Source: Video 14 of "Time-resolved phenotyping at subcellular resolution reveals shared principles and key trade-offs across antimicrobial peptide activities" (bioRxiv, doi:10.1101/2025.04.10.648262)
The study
The authors use time-lapse fluorescence microscopy to compare how different cationic antimicrobial peptides and synthetic mimics act on E. coli, in sparse cells, dense populations and biofilms.

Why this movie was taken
It is one of a set in which biofilms are imaged with different peptides or with none. E. coli ATCC 25922 carrying a GFP plasmid was grown for 3 h on glass in static wells (M9 medium with glucose and casamino acids, 37 °C), washed, then imaged. Indolicidin (label "+ Indo"), a natural bovine peptide, was added at twice its minimal inhibitory concentration about 1 h after imaging began. Green: GFP, the cells. Magenta: SYTOX Orange, a dye used to report cells with a permeabilized inner membrane. Left: 3D side views of GFP (top) and SYTOX Orange (bottom). Right: top view of both overlaid. Colour bars give intensity. Widefield z-stacks, deconvolved and 3D-rendered, every 30 min; printed clock 0 to 19 h. Scale bars 20 µm.

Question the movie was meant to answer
How do the amount and arrangement of cells, and the SYTOX Orange signal, behave over time in a biofilm given indolicidin?

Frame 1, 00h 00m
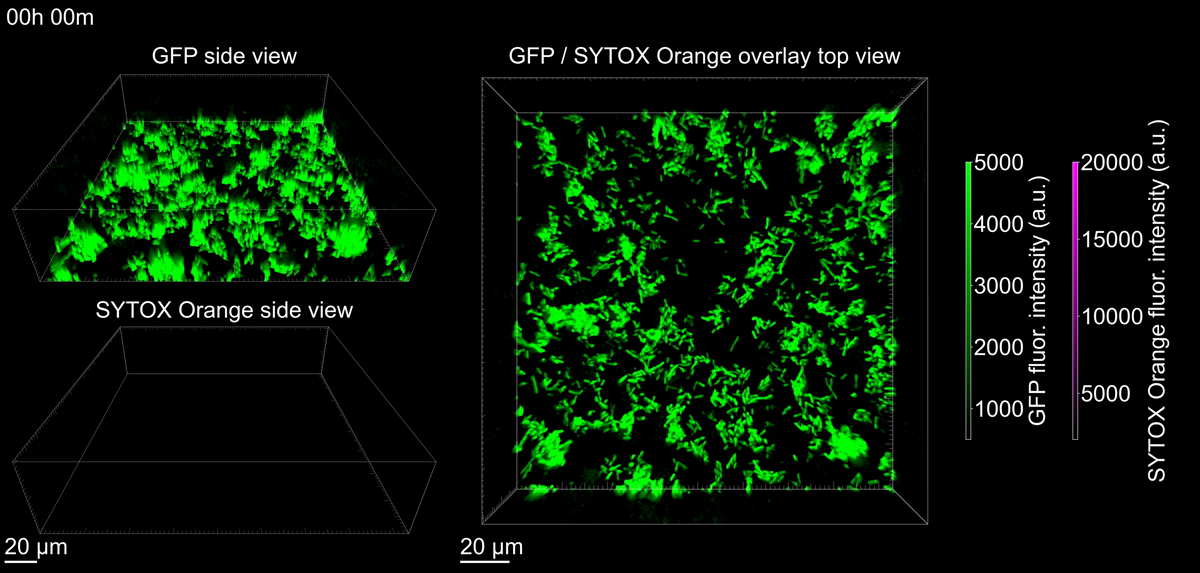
E. coli cells have settled on the glass and are starting a biofilm, with no peptide present yet. After 3 h of growth and a wash, the cells that remain are those that hold to the surface or to each other. Many lie flat as single rods or short chains, while others have gathered into clumps that rise above the glass in the side view, with bare glass between them. Attachment in E. coli generally relies on fimbriae, curli and secreted matrix, none of which is labelled here. Fed with glucose and casamino acids at 37 °C, these cells should keep dividing and fill the gaps.

GFP marks cells that have made and retained the protein. SYTOX Orange is kept out by an intact inner membrane and brightens on binding nucleic acid inside permeabilized cells. None shows above the display threshold, so the cells' inner membranes appear intact.

Indolicidin, due at about 1 h, is a short, cationic, tryptophan-rich peptide. In other work it crosses the outer membrane, can disturb the inner one, and also binds DNA and blocks its synthesis. The experiment therefore asks whether it breaches membranes, stops growth, or both, and whether crowded cells, which may soak up peptide and shield neighbours, escape.

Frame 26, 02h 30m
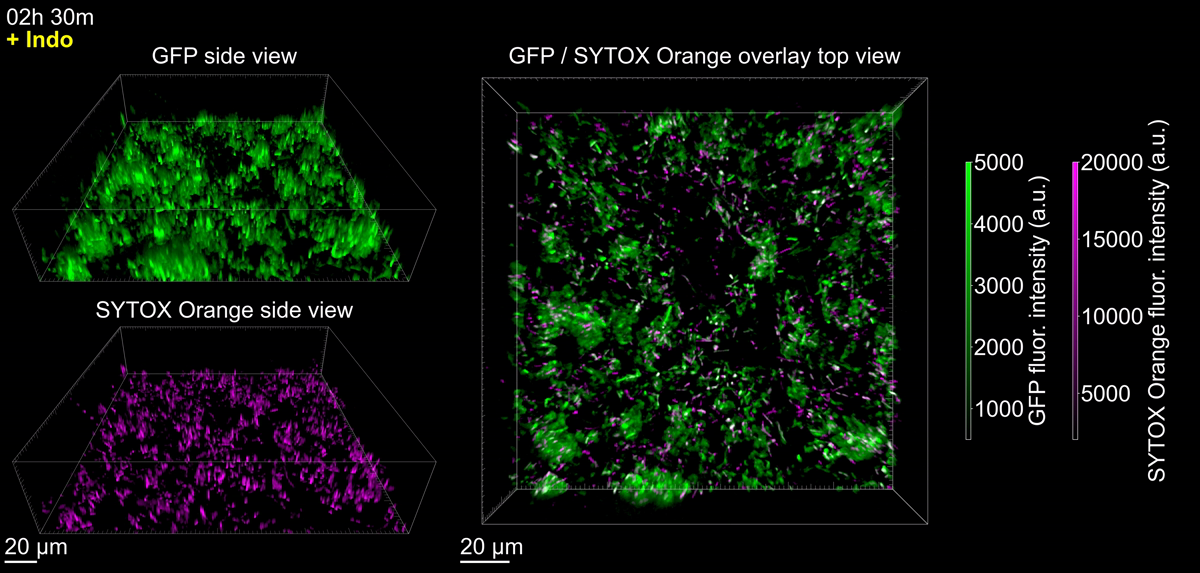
Indolicidin is breaching inner membranes cell by cell rather than all at once. SYTOX Orange is absent at 30 min, marks scattered cells at the first peptide-labelled time point (1 h), then reaches progressively more cells through 2 h 30 min. Such staggered entry could reflect differences in peptide uptake, envelope state or growth phase.

Most SYTOX-positive cells still hold GFP and are, at 2 h 30 min, at least as GFP-bright as their undyed neighbours. Probably the lesions first admit the small dye but not the much larger GFP. GFP also dims across the biofilm, including in cells without visible dye. The untreated biofilm of the same set dims at a similar pace with no dye-positive cells, so most of this early loss is probably not caused by the peptide.

The biofilm gained some cover by 1 h but has not gone on to fill its gaps as I expected. The untreated one doesn't fill them by this time either, so this says little about growth inhibition. Crowding gives little protection: dyed cells appear in the clumps as early as elsewhere, and by 2 h 30 min they make up about a fifth of the cell area there and about a third in the gaps. Clumps stay in place, so permeabilization has not yet dispersed them.

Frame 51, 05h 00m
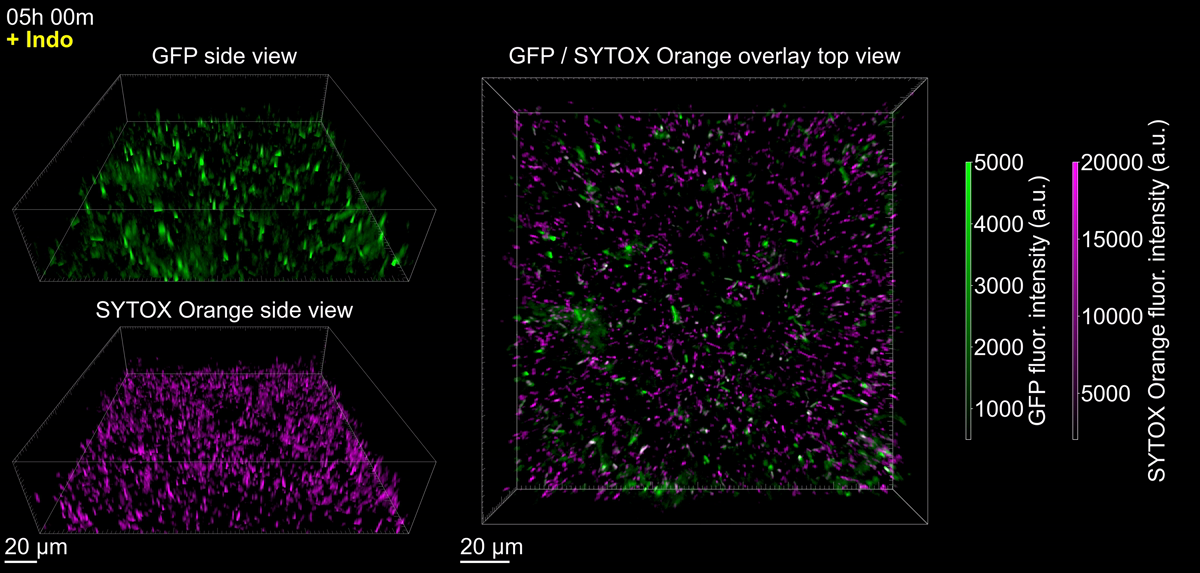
Indolicidin has now permeabilized most of the detectable cells. SYTOX Orange signal grows by about another half from 2 h 30 min to a peak at 4 h to 4 h 30 min, then slips slightly by 5 h. GFP falls throughout, and faster in the dyed cells: at 2 h 30 min they matched their neighbours, but by 4 h they typically hold less than half the GFP of undyed cells. This fits the earlier idea that small lesions admit the dye before GFP escapes. Bleaching is a weak explanation, since a biofilm given another peptide, Tur1A, in the same set keeps its GFP for hours.

Crowding gave at best a delay. Most clumps fade from the GFP view, leaving one dim, largely SYTOX-negative cluster and weaker patches near the edges. Dense SYTOX-positive mounds do not replace the lost clumps; dyed cells instead form a fairly even layer, including in former gaps. Clumps in the untreated biofilm also fade from view without any dye, so their loss is not in itself a sign of killing. Cells may have detached or redistributed, or may still be there below both display thresholds.

Scattered single cells still hold bright GFP without dye. Their position outside clumps suggests that cell-to-cell differences, not just shielding, affect susceptibility. Whether they are viable is unknown.

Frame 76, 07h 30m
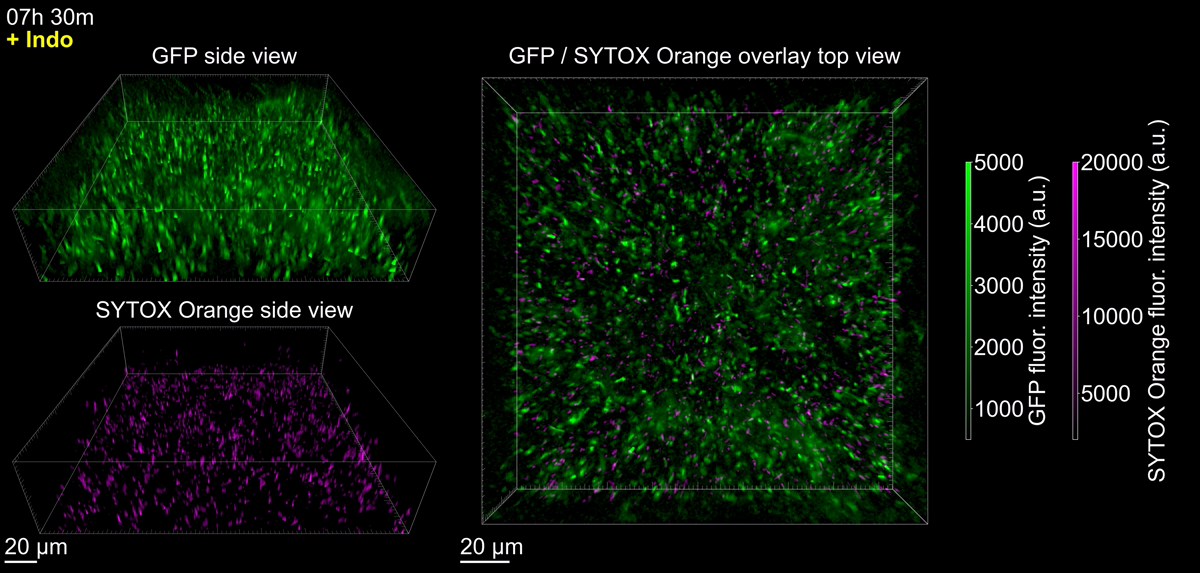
A GFP-positive, largely SYTOX-negative population is rebuilding the biofilm, so indolicidin has not eliminated it. Little recovers until about 6 h. Loose clumps then appear at 6 h 30 min, some well above the glass, and by 7 h 30 min GFP cells are spread across the whole surface, covering about a third of it, and extend upward. The untreated biofilm passes through a similar stage at about 3 h, so the peptide has delayed the population by roughly 4 h or more.

The clumps appear suddenly and do not keep their places from one time point to the next, and several long-lasting bright attached cells stay put without forming visible microcolonies. Cells arriving from the overlying liquid therefore probably contribute much of the recovery, with division adding more. Growth there could resume if dead cells had bound enough peptide to lower its free level; in other work, E. coli stopped by the peptide LL-37 absorb it this way and spare the rest (PMC6298785). Peptide breakdown or pre-existing tolerance could also contribute.

SYTOX Orange-positive cells decline steadily, starting before the GFP rise. Resealing is unlikely; DNA loss, detachment or dye depletion are likelier. Bleaching alone is doubtful, because dyed cells stay visible for many hours in the biofilm given Tur1A.

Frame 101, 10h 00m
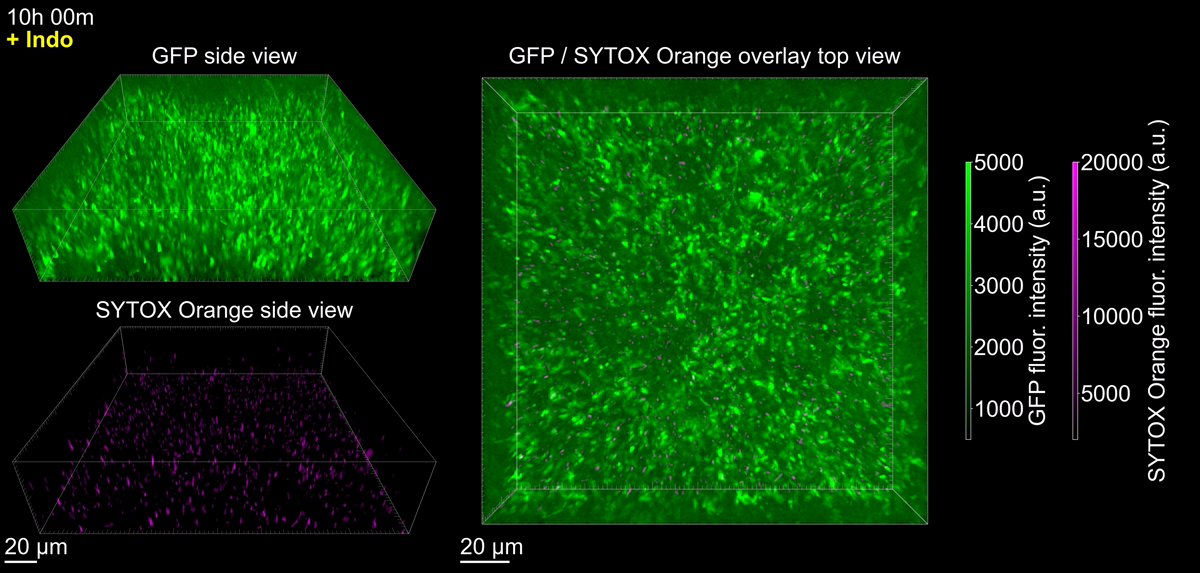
The surviving E. coli population is expanding strongly despite the peptide, and its new cells keep their inner membranes intact. Distinct GFP cells still occupy only about a quarter to a third of the field, but no area is left dark after about 9 h; the cells then brighten and gather into small dense groups by 10 h, while no new wave of SYTOX Orange follows. Indolicidin that is still free and active has therefore probably fallen below the level needed to permeabilize them, although tolerance could look the same. Brighter GFP also suggests active protein synthesis.

What fills the spaces between the cells is an even GFP haze that rises through the whole volume, fastest after 9 h. It probably comes largely from dense cells in the liquid above, blurred by swimming or lying out of focus in this widefield view. The untreated biofilm develops the same haze with no dye-positive cells, so GFP released by lysed cells is not needed to explain it. Individual bright cells still change position, so much of this layer may be only loosely attached.

SYTOX Orange-positive cells become fewer and their spots smaller and dimmer, mostly before 9 h. Some groups appear to fade in place, which favours loss of DNA or dye over detachment alone.

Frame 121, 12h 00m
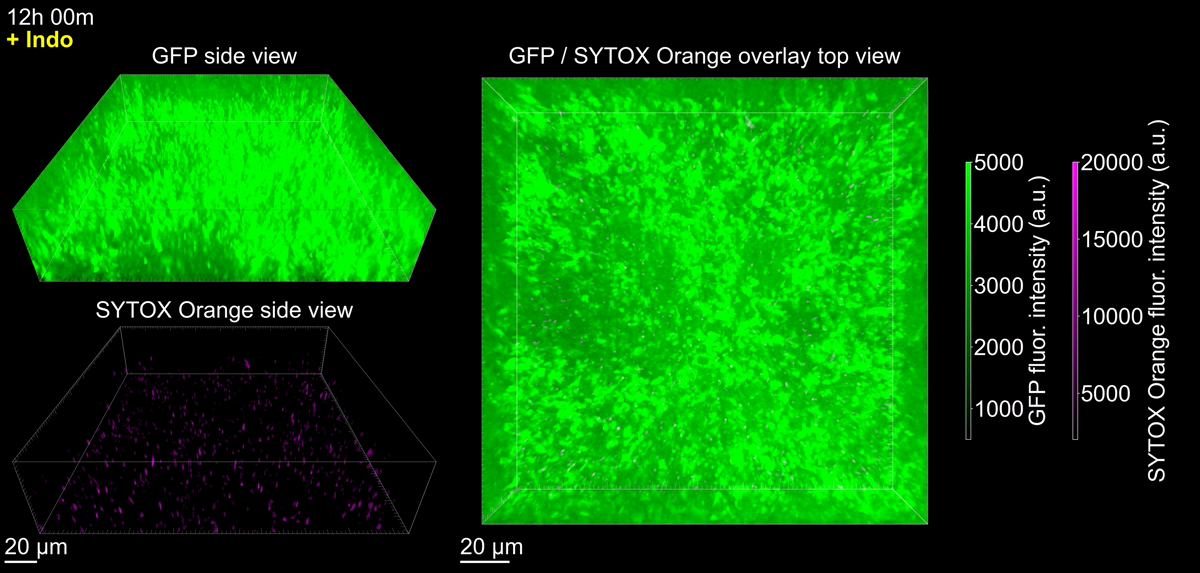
The recovered E. coli are now consolidating into a dense biofilm, with little sign of renewed killing. GFP-positive cells merge from scattered rods and small groups into broad, nearly continuous patches, with the fastest gain after 11 h. The larger patches and the sparser areas between them increasingly keep their places while the patches thicken. The sparser areas tend to lie where clumps stood early on, as they also do in the untreated biofilm. The old clumps may therefore still be on the glass, now dark in GFP, with newer cells settling and dividing mainly around them. That could hold the pattern in place even if many of the new cells are only loosely attached.

The diffuse GFP between patches also climbs steeply, consistent with continued growth above and within the layer. Both higher cell number and more GFP per cell could contribute, and saturation of the display prevents separating them.

SYTOX Orange-positive cells continue to thin out slowly in their own view, where GFP cannot mask them. A few spots persist in place, so these are probably remnants of the first killing wave still stuck within the new growth. Unlike the early clumps, the new ones have so far not been visibly permeabilized.

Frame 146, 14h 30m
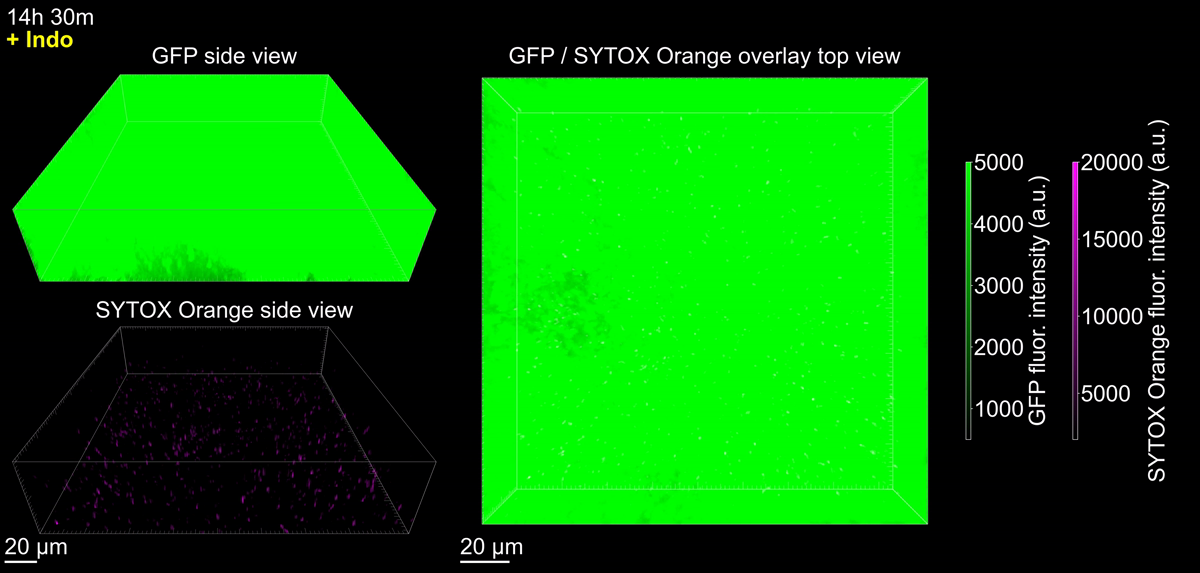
The E. coli that outgrew indolicidin are closing the last gaps in the layer as established patches broaden and merge from 12 h to 13 h 30 min. A low-GFP area toward one side keeps its place and shrinks inward until only a remnant is left at 14 h 30 min. It lies over a large early clump, so what fixes its position may be old, GFP-dark material beneath rather than firm anchoring of the new cells. Local division, recruitment from the liquid and growth over the old clump could each be closing it.

GFP now reaches the display ceiling through nearly the whole volume. That suggests continued growth and GFP synthesis, but out-of-focus light from dense cells contributes, so it doesn't show a solidly packed biofilm, and any later growth may be hidden.

SYTOX Orange-positive cells stay sparse and mostly near the glass, with no second wave. In the lingering gap, however, they become denser between 12 h and 14 h, to roughly twice the level elsewhere, before falling again. Few dyed cells now keep their place from one half hour to the next, so not all are fixed remnants of the first killing; some cells of the old clump may be losing membrane integrity late, or dyed cells may be collecting there.

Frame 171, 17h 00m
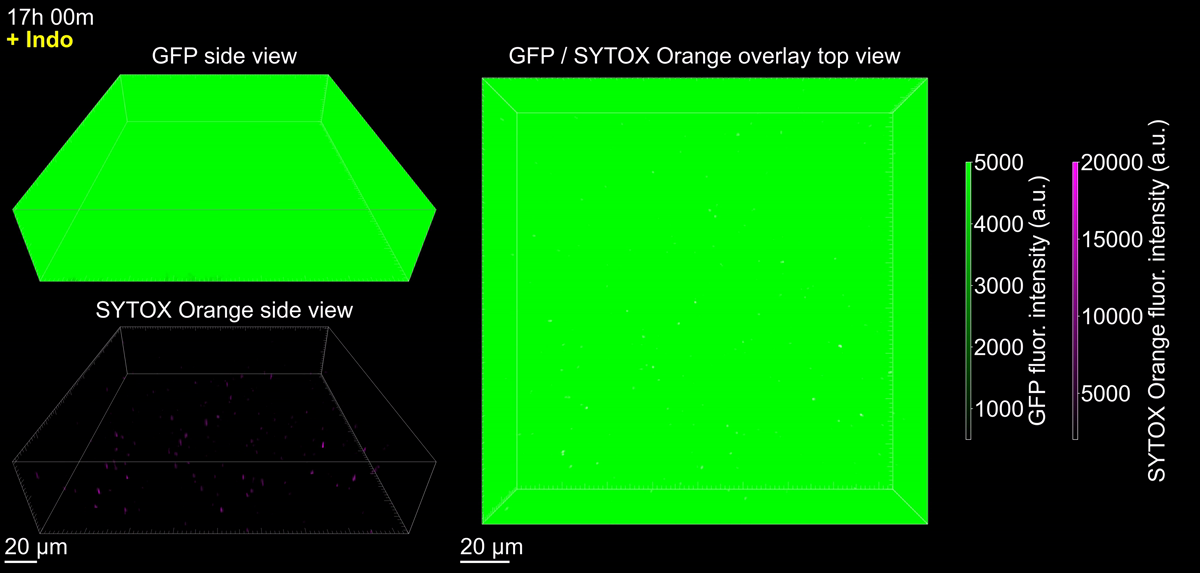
The recovered E. coli population has now overgrown the last visible gaps, and traces of the early killing are disappearing beneath it. Seen from above, the low-GFP area toward one side is almost closed by 15 h and gone by 15 h 30 min. A separate low-GFP patch at the front edge, also over an early clump, shows in the side view; it shrinks down toward the glass and leaves only faint traces by 17 h. There the base reaches the display ceiling last. Cells may be growing over and into these sites, but out-of-focus light from dense cells above could also hide them. With GFP saturated, continued growth or a plateau cannot be told apart.

SYTOX Orange-positive cells now drop faster, mostly after 15 h, to a sparse scatter by 17 h. Steady bleaching alone fits this poorly; DNA breakdown, loss of dye or displacement of dead cells by growing neighbours probably contributes. With no new permeabilized wave, indolicidin's membrane effect on this population appears to be over.

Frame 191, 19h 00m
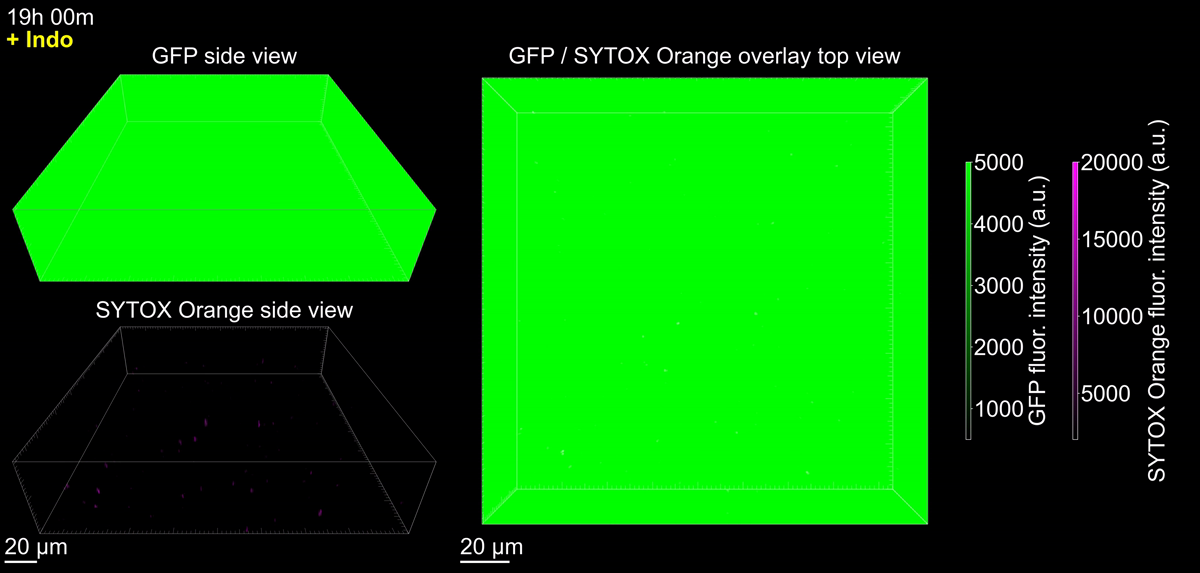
The recovered E. coli keep the whole volume filled while the remaining SYTOX-positive cells dwindle, with no second round of mass killing. The last faint low-GFP traces at the base are gone by about 18 h. After that GFP is at the display ceiling everywhere, so it cannot show whether the cells are still growing or, as is likely in a static well this long after feeding, entering stationary phase.

SYTOX Orange falls from several dozen scattered cells to roughly a third of that. A few keep their place throughout, probably dead cells trapped near the glass. Others appear at new positions, including one near the front edge at 19 h. They may be displaced corpses or occasional new deaths.

Overall, indolicidin permeabilized most of the detectable early cells, but a surviving minority regrew into dense, largely SYTOX-negative cover. Whether peptide loss or tolerance allowed this remains unresolved.

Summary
E. coli start as attached rods and clumps with no detectable SYTOX Orange (0 h). Indolicidin, added at about 1 h, then breaches inner membranes cell by cell. SYTOX signal reaches about two-thirds of its peak by 2 h 30 min and peaks at 4 h to 4 h 30 min, while GFP keeps falling until about 5 h 30 min. Dyed cells first keep their GFP and then lose it faster than undyed ones, so the small dye probably enters before the larger GFP escapes. Part of the early dimming also occurs without peptide. Most clumps fade from view, leaving a fairly even layer of permeabilized cells with scattered GFP-bright, dye-negative survivors.

GFP cells return from about 6 h 30 min, cover about a third of the glass by 7 h 30 min and form dense patches by 10–12 h within a rising haze. Arrival from the liquid and division probably both contribute. The last gaps close between 14 h 30 min and 18 h, after which GFP is saturated. SYTOX-positive cells dwindle throughout the recovery, with no second wave, and almost none remain by 23 h. Probably the first cells killed bound enough peptide to free later ones from it, as shown for LL-37 (PMC6298785), but peptide breakdown or tolerance could look the same.

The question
The movie answers this partly. It clearly shows the sequence: intact, clumped cells (0 h); widespread permeabilization with loss of GFP and clumps (5 h); GFP-positive, mostly SYTOX-negative regrowth (10 h); near-complete cover (14 h 30 min); and only a few SYTOX-positive cells left (19 h). Indolicidin therefore strikes most of the early cells but does not stop the population from recovering. In the untreated biofilm of the same set, GFP reaches the display ceiling by about 9 h 30 min, some 5 h earlier, with almost no SYTOX-positive cells; the peptide delayed overgrowth rather than preventing it.

Late cell amount and arrangement are not resolved, because GFP reaches the display ceiling and out-of-focus light adds to it. Falling SYTOX Orange doesn't show that cells recovered, since dead cells can lose DNA, dye or attachment. Loss of clumps from the GFP view is not specific to killing, since untreated clumps fade too. The movie cannot show why regrowth occurs.

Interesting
1. Late low-GFP areas lie over early clumps: the last large gap (14 h 30 min) sits where a clump stood at 0 h and a dim cluster remained at 5 h. The same inverse match appears in the untreated biofilm, so it doesn't require peptide or dead cells. Old clumps may stay on the glass but turn GFP-dark, perhaps for lack of oxygen, which GFP needs to mature (PMC10623331). The overlap is clear, the cause speculative. A membrane stain or an oxygen-independent reporter would test it.

2. SYTOX-positive cells decline before GFP recovers, some fading in place. Under Tur1A in the same set, dyed cells persist to 23 h, so bleaching alone is unlikely if imaging was alike. Corpses may lose DNA, or dye may be depleted. I am moderately sure of DNA loss. Adding fresh dye and labelling the nucleoid would separate these.

3. Some isolated cells keep bright GFP without dye at 5 h, so susceptibility seems to vary outside clumps too. I am fairly sure of the variation, unsure whether these cells seed regrowth. Faster single-cell tracking, and re-exposing regrown cells to fresh peptide alongside assays of the spent medium, would distinguish tolerance from peptide loss.

